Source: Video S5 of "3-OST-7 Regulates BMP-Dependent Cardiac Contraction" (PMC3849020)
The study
The authors use morpholinos to knock down 3-OST-7, an enzyme that adds a rare sulfate modification to heparan sulfate sugar chains, in zebrafish embryos, and examine heart development and function, including the electrical activity, calcium handling and contraction of the two chambers.

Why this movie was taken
It is the control recording for calcium imaging in explanted hearts. The embryo was injected with a 3-OST-5 morpholino, used here as the control injection. At 48 hours post fertilization the heart was dissected out, incubated in the calcium indicator Fluo-4 (green, brighter when intracellular calcium rises) and imaged by high-speed confocal microscopy. A single heart is shown in one panel; the ventricle is on the right and the atrium on the left. A separate movie shows a 3-OST-7 morphant heart. No clock or scale bar is visible in the frames supplied, and the frame interval and scale are not stated.

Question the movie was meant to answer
How does the calcium signal change over time and space in the atrium and ventricle of a control heart?

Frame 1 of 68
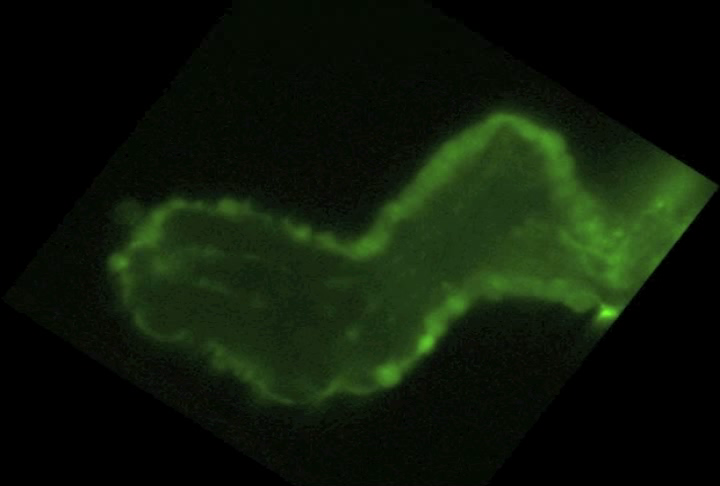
The two-chambered heart of a 48-hour zebrafish embryo is a tube of electrically coupled cardiomyocytes lined by endocardium, here cut in optical section so that the myocardium outlines each lumen. In zebrafish generally, pacemaker cells at the venous inflow start each beat. Excitation crosses the atrium, slows at the atrioventricular canal, then spreads through the ventricle. In each cell, depolarization opens L-type calcium channels, and calcium entering through them, with some released from the sarcoplasmic reticulum, drives the myofilaments. SERCA and sodium-calcium exchange then clear it. Fluo-4 reports that rise and fall, so this control heart should show the order, spread and recovery of calcium in the two chambers, the baseline for judging the 3-OST-7 morphant.

At this moment the ventricular wall gives more Fluo-4 signal than the atrial wall, as a thicker, fairly continuous band, while the atrium is a thin, beaded, dimmer rim. The ventricle could be holding calcium from a beat, but its thicker muscle and uneven dye loading could give the same contrast at rest, and one frame cannot separate these. A few rounded cells near the chamber junction stand out, perhaps from heavier loading or sustained high calcium. The atrium is probably between transients; later frames must test that.

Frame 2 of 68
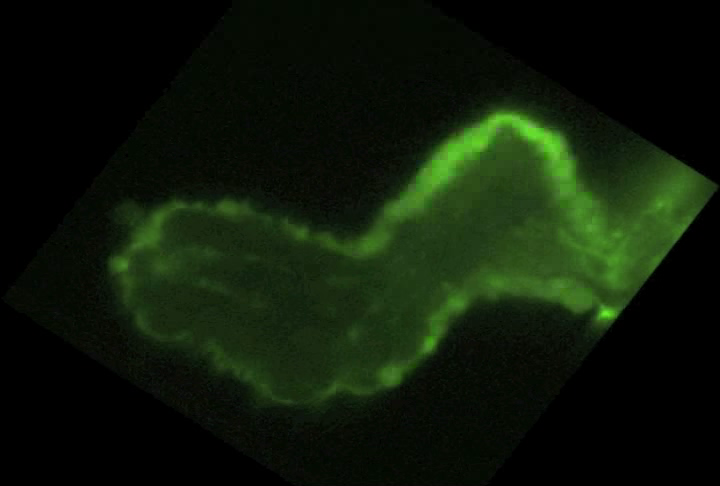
The ventricle has begun a calcium transient. Between these two frames, Fluo-4 signal rises sharply along the whole convex outer wall, on both sides of its peak, by roughly 40 to 65 percent over most of its length. The inner curvature gains little, and the wall beside the atrioventricular junction is flat or dimming. The muscle outline scarcely moves, so this is a rise in intracellular calcium rather than wall thickening or a focus shift; it probably reflects L-type calcium entry following depolarization. The outer wall was therefore near rest in frame 1, and much of its contrast with the atrium came from thicker muscle or dye loading.

The bright junctional cells now lose signal while the outer wall gains it. This favours calcium clearing after an impulse that has just passed through the canal, rather than heavy loading alone or sustained calcium. The inner curvature may likewise have fired already, or may simply respond less; two frames cannot decide. In other zebrafish work, calcium mapping shows unequal conduction speeds along inner and outer curvatures [PMC5747520], so one wall could well lead the other. The atrium stays dim, so any atrial transient that triggered this beat had probably largely decayed before the clip began.

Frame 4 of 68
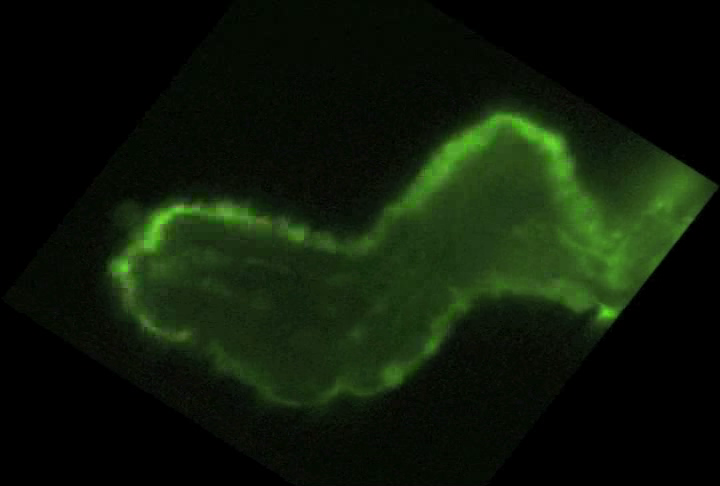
The atrium now fires its own calcium transient while the ventricle is recovering. Fluo-4 signal first rises in a short arc of atrial wall at the end farthest from the ventricle, then runs round that end and along one side wall toward the atrioventricular junction, while the opposite side wall stays dim. That origin fits a beat started by pacemaker cells at the venous inflow, where calcium mapping in other 52-hour hearts places fewer than ten initiating cells [PMC5747520], and passed from cell to cell through gap junctions, each cell opening its calcium channels as it depolarizes. The patchy front could be real uneven conduction, or partly video compression.

The ventricular outer wall holds its calcium for one frame and then dims along its whole length, losing about half of its rise, and the inner curvature fades too, probably as SERCA and sodium-calcium exchange remove calcium. Its rise preceded this atrial transient, so the two belong to successive beats. The ventricle passes through peak calcium and starts to recover without visibly shortening, so contraction may be weak or suppressed for imaging.

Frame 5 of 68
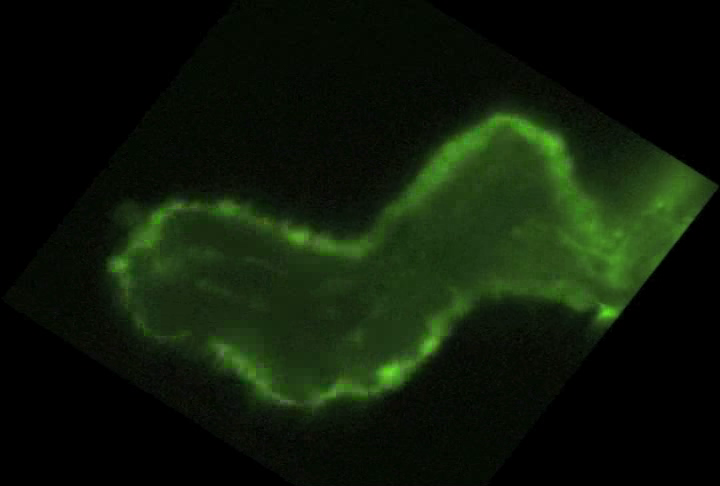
The atrial calcium wave has swept from the inflow end toward the ventricle, and the cells that fired first are already recovering. Fluo-4 signal drops along the inflow arc and the nearby stretch of wall, while it rises where that wall meets the atrioventricular junction and along most of the opposite wall, which was dim before. Excitation therefore travelled down both sides, with the second wall lagging, perhaps because it has a longer path or slower coupling.

The earliest side wall loses about three quarters of its calcium rise within one frame step, while the ventricle loses only about a third. This suggests that atrial cells have shorter calcium transients, probably through briefer action potentials or faster removal by SERCA and sodium-calcium exchange.

The rounded cells near the junction also brighten with the wave, which confirms that they take part in the beat and fire after the atrial inflow. The ventricle shows no new upstroke, consistent with the expected atrioventricular delay.

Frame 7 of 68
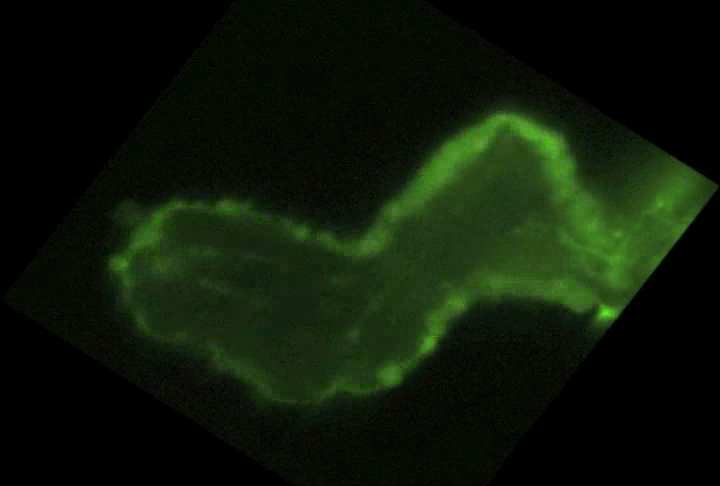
The atrial impulse has crossed the atrioventricular canal and is setting off the next ventricular beat. Atrial Fluo-4 signal first falls along both side walls, while the muscle at the canal brightens on both sides and the outer ventricular wall still dims slightly. The signal then climbs along the inner curvature, beginning beside the canal, and only afterwards starts up in the outer wall. This order, atrium, canal, then ventricle, shows excitation passing through the junction. The pause fits the slow canal conduction mapped in other zebrafish hearts near this stage [PMC5747520], where low-conductance connexins are enriched [PMC8558220]; in a beating heart it would let the atrium empty first.

The atrium is mostly near baseline as the ventricle fires, supporting its shorter transients. Some beaded cells beside the canal remain bright, so calcium clears later there, or dye loading is heavier.

By the current moment the inner curvature has made most of its rise while the outer wall has made only a small part of its own. The inner curvature therefore leads, and the outer wall was the last region to fire when it brightened in frame 2. The chamber outlines barely move, so contraction still looks weak or suppressed.

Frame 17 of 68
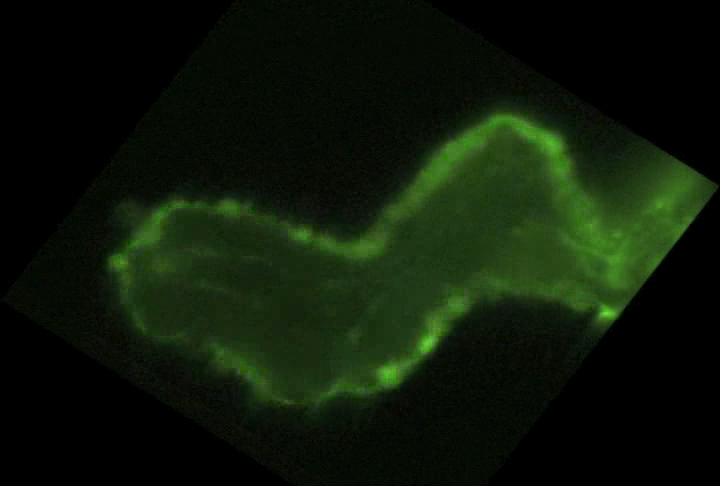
The heart keeps a regular one-to-one rhythm, with each atrial impulse followed by one ventricular transient. At the current moment the impulse is in the atrioventricular canal: inflow muscle has cleared its calcium, muscle on both sides of the canal is bright, and the outer ventricular wall is near its lowest signal. This state recurs every five to six frames with similar brightness and no dropped beat, so pacemaking, conduction and calcium removal look stable.

Outer ventricular Fluo-4 signal climbs within one to two frames and fades over the next three to four, while atrial segments mostly rise and fall within one or two. The slower ventricular recovery probably reflects longer action potentials and sustained L-type calcium entry.

The inner curvature again brightens before the outer wall peaks. The beaded canal cells dim once the ventricle peaks, favouring delayed activation and clearance over dye loading alone. The chamber outlines still barely move.

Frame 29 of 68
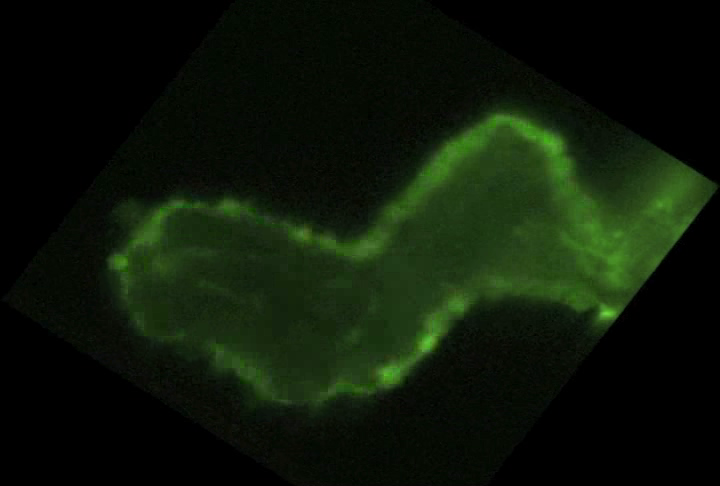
The heart has completed two more one-to-one beats and returned to the same state: atrial calcium is falling, canal muscle is bright and the ventricle is near its minimum. Pacemaking, coupling and calcium removal therefore remain stable, with no dropped or extra beat.

The beat is slowest at the canal. The atrial wave takes about two frame steps to go from the inflow arc through both side walls, but the short canal stretch needs a similar time and stays bright until the outer ventricular wall fires. This probably reflects weak gap-junction coupling and slow, calcium-dependent upstrokes in canal cells, although prolonged calcium there does not measure conduction speed directly.

The inner curvature again brightens first; the outer wall then jumps in about one step along its whole length and holds for about two frames. Atrial inflow fires again while ventricular calcium is still falling, so in a beating heart the atrium would fill a relaxing ventricle.

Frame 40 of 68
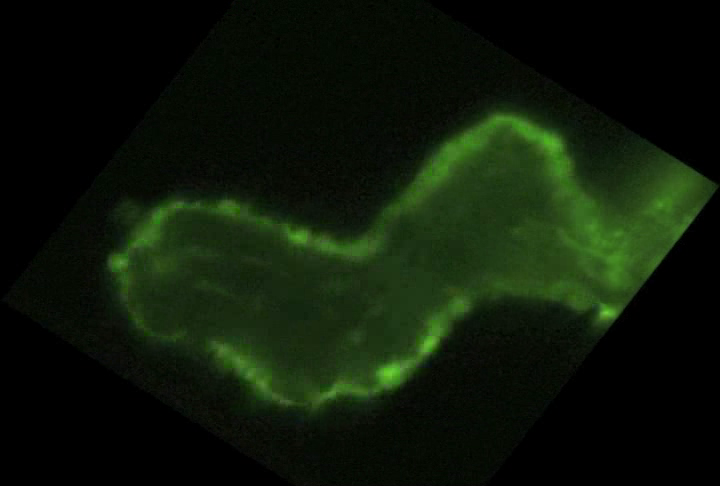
The heart has run just under two more one-to-one beats, so the current moment falls earlier in the atrial cycle than the last. The impulse is spreading through the atrial wall nearest the canal and along the convex wall, inflow muscle is clearing its calcium, and the ventricle is still recovering. Similar signal at matching phases shows no sign of run-down.

The atrial route also repeats. Fluo-4 rises first in an arc of inflow wall ending at a gap in the myocardium, perhaps the venous opening near the pacemaker cells. It then runs along the inner atrial wall, and the opposite, convex wall beyond the gap peaks a step after the inflow part of that inner wall. The convex wall fires late even right beside the gap, close to where the beat began. This consistent lag favours a fixed longer or out-of-plane path, round the opening, over random patchiness.

The canal still looks slow because it occupies a similar time over a much shorter distance, allowing atrial calcium to fall before the ventricle fires.

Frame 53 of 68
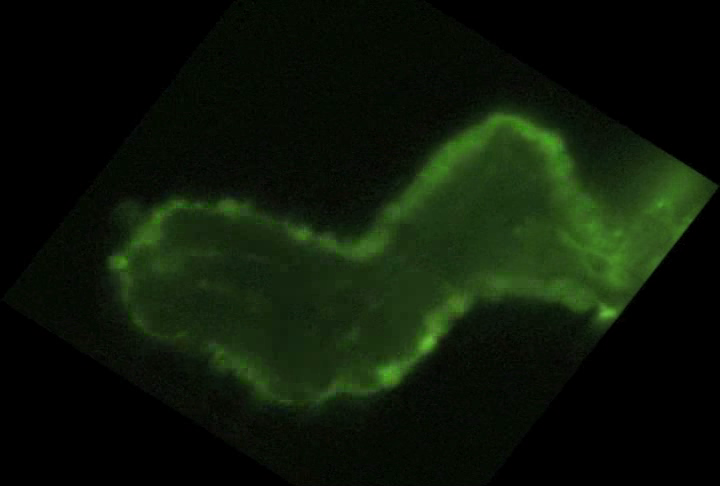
The heart has completed two more one-to-one beats plus about one step, so the impulse is now leaving the atrioventricular canal for the ventricle. This is the state of frame 29 carried slightly further, with similar signal, so pacing, coupling and calcium handling remain steady.

The canal muscle itself now gives better evidence of slow conduction. As atrial Fluo-4 signal falls, the brightening shifts along both canal walls, from the atrial side toward the ventricle, at several times less distance per frame than the atrial wave covers. The prolonged canal signal is therefore partly a moving activation front and partly calcium lasting longer in each stretch than it does in the atrium. The inner curvature is already rising, the canal end ahead of the outflow end, while the outer wall stays low. By contrast, the convex atrial wall fires along most of its length within one step.

Ventricular recovery is less staggered than activation. The inner curvature, which fired first, also fades first; the outer wall then dims almost together, with the limb facing the outflow slightly last. The outer wall reaches its minimum just before the next impulse arrives, so calcium does not visibly accumulate from beat to beat.

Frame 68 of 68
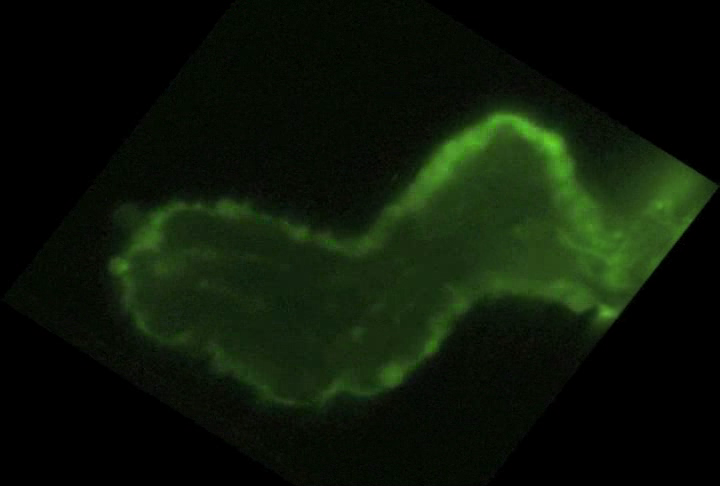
The heart has completed two more one-to-one beats plus half a cycle, ending with the ventricle about halfway through its calcium recovery and the atrium at rest. Fluo-4 has already fallen along the whole outer wall, including the apex, and stays highest relative to its own range in the limb facing the outflow; the inner curvature and canal beads have dimmed. The next inflow firing would be due one frame later.

When the ventricle fires, the atrium does not brighten again, so no retrograde wave is visible. Refractory canal and atrial cells probably block re-entry, since canal calcium is still clearing at that point. Inflow muscle stays near baseline for about four of every six frames, whereas the outer ventricle is low for only about two to three, consistent with a longer ventricular transient.

The wall outlines nearly match at opposite ventricular calcium phases, so shortening is almost absent rather than merely weak. It was probably suppressed for imaging; in zebrafish larvae, stopping contraction raises calcium levels and transient size and slows the rate [PMC11118826]. This control therefore shows stable, directional activation and recovery, but cannot show how calcium drives contraction.

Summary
The heart passes each beat through electrically coupled muscle, and Fluo-4 shows the resulting calcium rise. Atrial inflow muscle fires first, presumably driven by pacemaker cells (frames 3 and 4). The wave runs along the inner atrial wall, with the opposite convex wall lagging (frames 5 and 40), and crosses the canal slowly as atrial calcium clears (frames 7, 17 and 53). The ventricle then fires, inner curvature before outer wall, and recovers in a similar order, the outer limb facing the outflow slightly last (frame 68). Calcium probably enters through L-type channels, with some sarcoplasmic reticulum release, and is cleared by SERCA and sodium-calcium exchange.

The atrium fires eleven times. Along the side wall near the inflow the signal peaks from frame 4 to frame 63, six frames apart except for one five-frame interval (frames 10 to 15); the mean is 5.9. The ventricle's intervals are also shortest around then, so one beat may have been slightly early or a frame may be missing. Every atrial wave led to one ventricular transient. Peak and resting signal both fall by several percent over the clip, as tissue beside the ventricle also dims, so this is probably bleaching rather than run-down. Outlines barely moved, so contraction was probably suppressed. Without a frame interval, I cannot give a rate in seconds.

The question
Calcium rises in a fixed order each beat: atrial inflow, atrial walls, canal, ventricular inner curvature, then outer wall. From inflow to outer wall takes about four of the six frames, and roughly half of that is spent between the end of the atrial wall and the ventricle. Most atrial segments stay above half-height for about one and a half to two frames. Ventricular muscle stays above half-height for about three, with a quick rise and slower recovery in the outer wall, which reaches its minimum before the next impulse. Frames 4 to 7 show the sequence best; frames 17, 40 and 53 show it repeating, and frame 68 shows the ventricle half recovered with the atrium at rest.

The movie answers the order and pattern clearly, but timing only partly: about six frames per beat is coarse, and Fluo-4 gives relative calcium. One heart cannot show variation or the morphant difference, and a heart that is not shortening may handle calcium differently from a beating one [PMC11118826].

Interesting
1. The convex atrial wall fires after the inflow part of the inner wall. In ten of eleven beats the lag shows as a separate frame step; in one beat (frame 10) both appear together. The convex muscle beside the myocardial gap fires more than a frame after the inflow arc just across that gap, so a detour round the opening is plausible; different coupling between walls is the alternative. I am confident of the lag, not the cause. Faster voltage mapping in three dimensions with a pacemaker reporter such as *isl1* would test this.

2. Canal activation creeps from the atrial side toward the ventricle, covering roughly a quarter to a sixth of the distance per frame that the atrial wave does. The rounded cell on the atrial side clears calcium as fast as atrial muscle, but the beads farther into the canal stay bright about twice as long. These may be weakly coupled, slow-conducting muscle with longer transients. Slow canal conduction is known from other zebrafish hearts [PMC5747520], and low-conductance connexins are enriched there [PMC8558220]. I am confident of the slow progression. Voltage imaging, connexin staining and a genetic calcium sensor would separate the causes.

3. Calcium spreads along the ventricular inner curvature from canal to outflow over about one frame, yet the much longer outer wall then rises almost at once. Fast outer-curvature conduction could explain this, as curvatures conduct unequally in other zebrafish hearts [PMC5747520]; so could a wave arriving from outside the optical section. Recovery follows the same order with a smaller spread. I am confident of the order, less so of the cause. Dual voltage and calcium imaging, with pacing from the apex, would show whether recovery follows activation order or is fixed by region.

